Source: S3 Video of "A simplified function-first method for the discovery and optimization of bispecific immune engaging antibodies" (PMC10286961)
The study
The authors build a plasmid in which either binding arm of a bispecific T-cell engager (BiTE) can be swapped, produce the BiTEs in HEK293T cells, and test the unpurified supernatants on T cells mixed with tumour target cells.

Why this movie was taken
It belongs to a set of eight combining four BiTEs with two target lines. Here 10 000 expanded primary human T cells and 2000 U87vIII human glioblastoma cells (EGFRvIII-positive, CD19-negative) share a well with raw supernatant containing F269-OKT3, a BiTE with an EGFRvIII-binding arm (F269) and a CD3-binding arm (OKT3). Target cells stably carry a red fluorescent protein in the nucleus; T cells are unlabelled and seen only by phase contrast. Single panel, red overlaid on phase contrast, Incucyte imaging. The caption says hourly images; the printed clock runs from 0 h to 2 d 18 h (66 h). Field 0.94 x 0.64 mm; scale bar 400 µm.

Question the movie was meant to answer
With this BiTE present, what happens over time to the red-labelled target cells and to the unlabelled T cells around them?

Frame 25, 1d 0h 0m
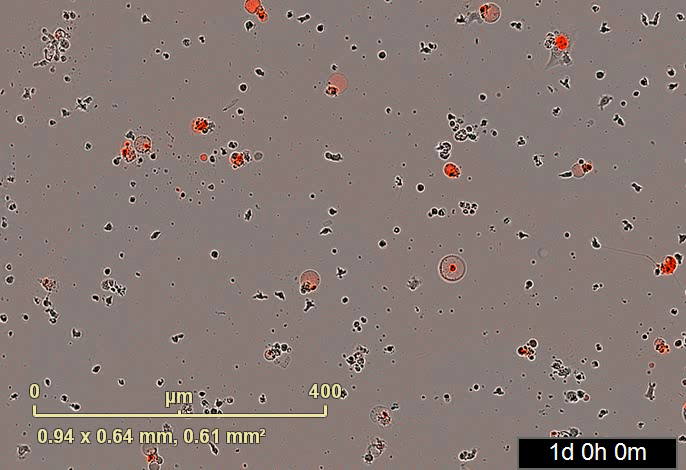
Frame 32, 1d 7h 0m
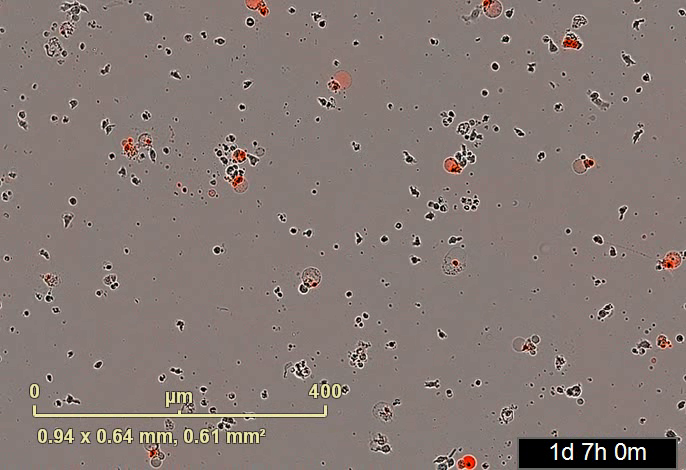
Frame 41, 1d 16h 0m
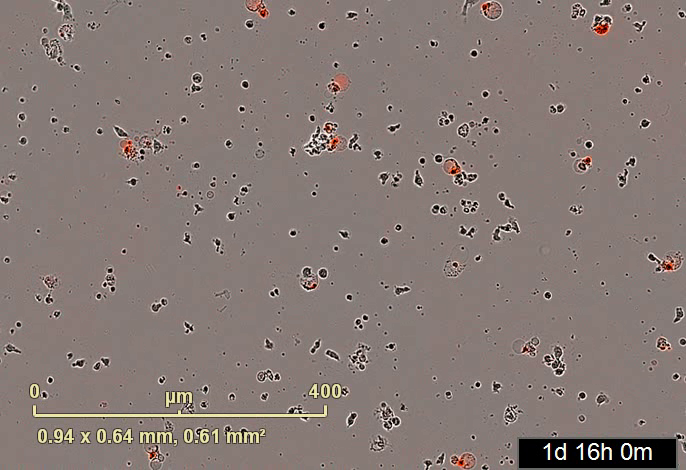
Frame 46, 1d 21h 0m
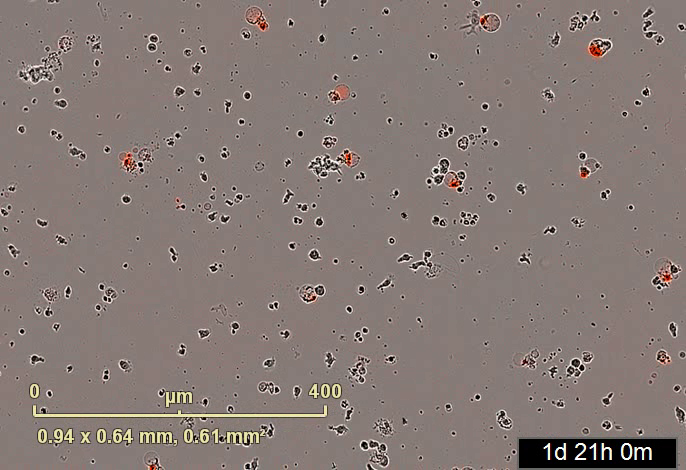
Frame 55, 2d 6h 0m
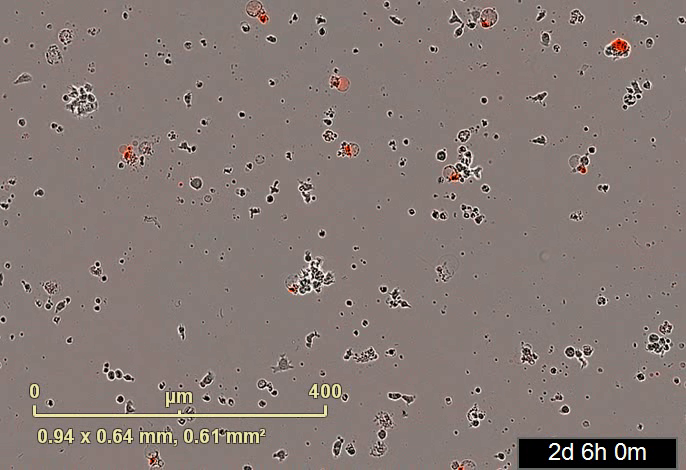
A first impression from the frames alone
T-cell knots assemble on dead targets, then shed the corpse and persist. Seen: around 30-32 h two labelled corpses carrying T cells come together, with T cells filling the gap between them. A compact mass forms with the labelled bodies inside or at its edge (frames 32-38). At 40-42 h the labelled bodies lie at the rim and then outside, as two separate pieces, while the T-cell mass stays coherent and leaves. The upper-left knot also builds up beside corpse remnants before leaving (frames 46-55). Inference: the corpse may act as a seed that concentrates T cells until their own adhesion takes over, after which they sort away from it. Homotypic adhesion of activated T cells is known; a corpse-seeded knot that expels its seed is less obvious and is only suggested here by two cases. Unlabelled debris could remain at the core.

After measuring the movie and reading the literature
Roaming T-cell clumps carry, then drop, dead targets
In two films of antibody-directed killing, T cells gathered into moving clumps, and 7 of the 10 clumps followed left a dead tumour cell behind while staying together; in one clump two dead cells were measured to have been dragged about 130-160 micrometres first.

The test that corpses seed T-cell knots could not be made. My automatic contact measure gave 57% against 14% for shifted positions here, but 86% against 40% and 100% against 26% in the non-killing controls S1 and S2, so it cannot separate seeding from ordinary detections on targets. What remains is what was followed by eye.

The movement and shedding are real. In the main movie two corpses carrying T cells meet at frame 32, become one mass with the T cells and are shed as two pieces at frames 41-42 while the T-cell knot leaves intact. They end 128-159 µm from where they met; a stationary corpse shifts 8 px (about 11 µm). The brighter one then stays put for about 17 hours. At upper left, a second knot stays tethered to a ghost for about eight hours and departs without it.

Of ten clumps followed in the main movie and S4, seven left a remnant and stayed together, two did not in view, and one did so partly. They were picked because they were visible, and hourly frames leave identity inferred. Four were seen towing; only one was measured.

The first reader's sequence needs changing. Corpses do not sort steadily outward: they alternate between the rim and overlying the mass. Shedding is not final either. One corpse is visited twice by knots, and an S4 rosette loses and regains a red body before leaving it at frame 24. The large S4 knot was already formed before it took up its corpse. Six of seven assemblies watched began on or beside targets, corpses or ghosts, but the seventh, in S5, began far from any red, and without a random expectation the count cannot establish seeding.

Reversible hold on corpses by self-adhering T-cell clusters fits best. The adhesion molecules are untested, and a hidden target fragment in the core is not excluded. No comparable roaming knot appeared in S1, S2 or S7, judged from six frames each. The claim covers U87vIII with two F269 BiTEs.

Figs 3 and 4, the panels for this experiment, plot only target fluorescence, and the passages read mention no clusters. The nearest paper opened states that CAR T clusters lift tumour cells and carry them around, and LFA-1/ICAM-1 clustering of T cells is established. What may be new is modest: release with the clump intact, and renewed contact. Fast imaging with membrane labels, and LFA-1 blockade, would test the rest.

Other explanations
1. Corpse as a true seed, then expelled by differential adhesion (about 15%). For: 6 of 7 watched assemblies at targets or ghosts. Against: corpses alternate between rim and overlay, are regained, and 2 of 10 clumps never release in view. 
2. Knots form by activation alone and meet corpses by chance (about 25%). For: the S5 rosette, a preformed S4 knot collecting a corpse, and a contact test no stronger than in controls. Against: repeated assembly at killing sites. 
3. An unlabelled target fragment stays at the core (about 30% as an additional factor; not excluded). Only nuclei are labelled and red fades. Against a whole corpse at the core: the bleb leaves with the red body. 
4. Drift or convection moves the corpses (<5%): reference 8 px against 94-116 px, and the dropped corpse then stays put. 
5. Knots are tumour or HEK293T cells (<5%): cell size and build-up from single T cells argue against it.

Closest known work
PMC6891905 (opened, passages) is the nearest: CAR T cells merge into large clusters that envelop tumour cells, and "tumor cells are often lifted from the spots and carried around by the CAR T cell clusters". Same: antigen-dependent T-cell clusters carry targets. Left as new after the passages read: release with the cluster intact (7 of 10), a second visit to the same corpse (1 corpse in the main movie; repeat contact in 1 S4 rosette), and a BiTE/glioma setting. The full paper and its movies were not read, so release may be shown there. 
PMC6143661 (opened, passages): activated CD8 T cells aggregate by LFA-1/ICAM-1; blockade reduces clusters. Same: self-adhesion of T cells. Different: no towing or shedding in the passages read. 
PMC7669268 (abstract only): CTLs at targets recruit others by CCL3/CCL4. Different: recruitment, not release. 
PMC5059872 (listing only): single CTLs detach from dying targets; not clusters. 
PMC5538299 (abstract only): EpCAM BiTE leads to T-cell clustering.

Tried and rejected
Contact-with-red test and automated onset test: rejected, because non-killing controls S1 and S2 give contact as high or higher and a similar excess over shift, the detector fires on live U87 bodies, corpses already carrying T cells count as knots, and faded ghosts carry no red. In the main movie 8 of 26 automated onsets lay 28 px or more from red, which does not favour seeding at labelled corpses, though some are unlabelled ghosts. Clump-area count: rejected; growing U87 and Raji clumps dominate, and S1 also returned red-less areas (1-4 per frame). Steady core-to-rim sorting of corpses: rejected. Drift as cause of towing: rejected with a stationary reference. Exact knot identity across hourly gaps or when a knot leaves the crop (S4 frames 43-45): inferred, not shown. My earlier figures for S4 rosette release at 20 as final and knot B at about 60 px were corrected.

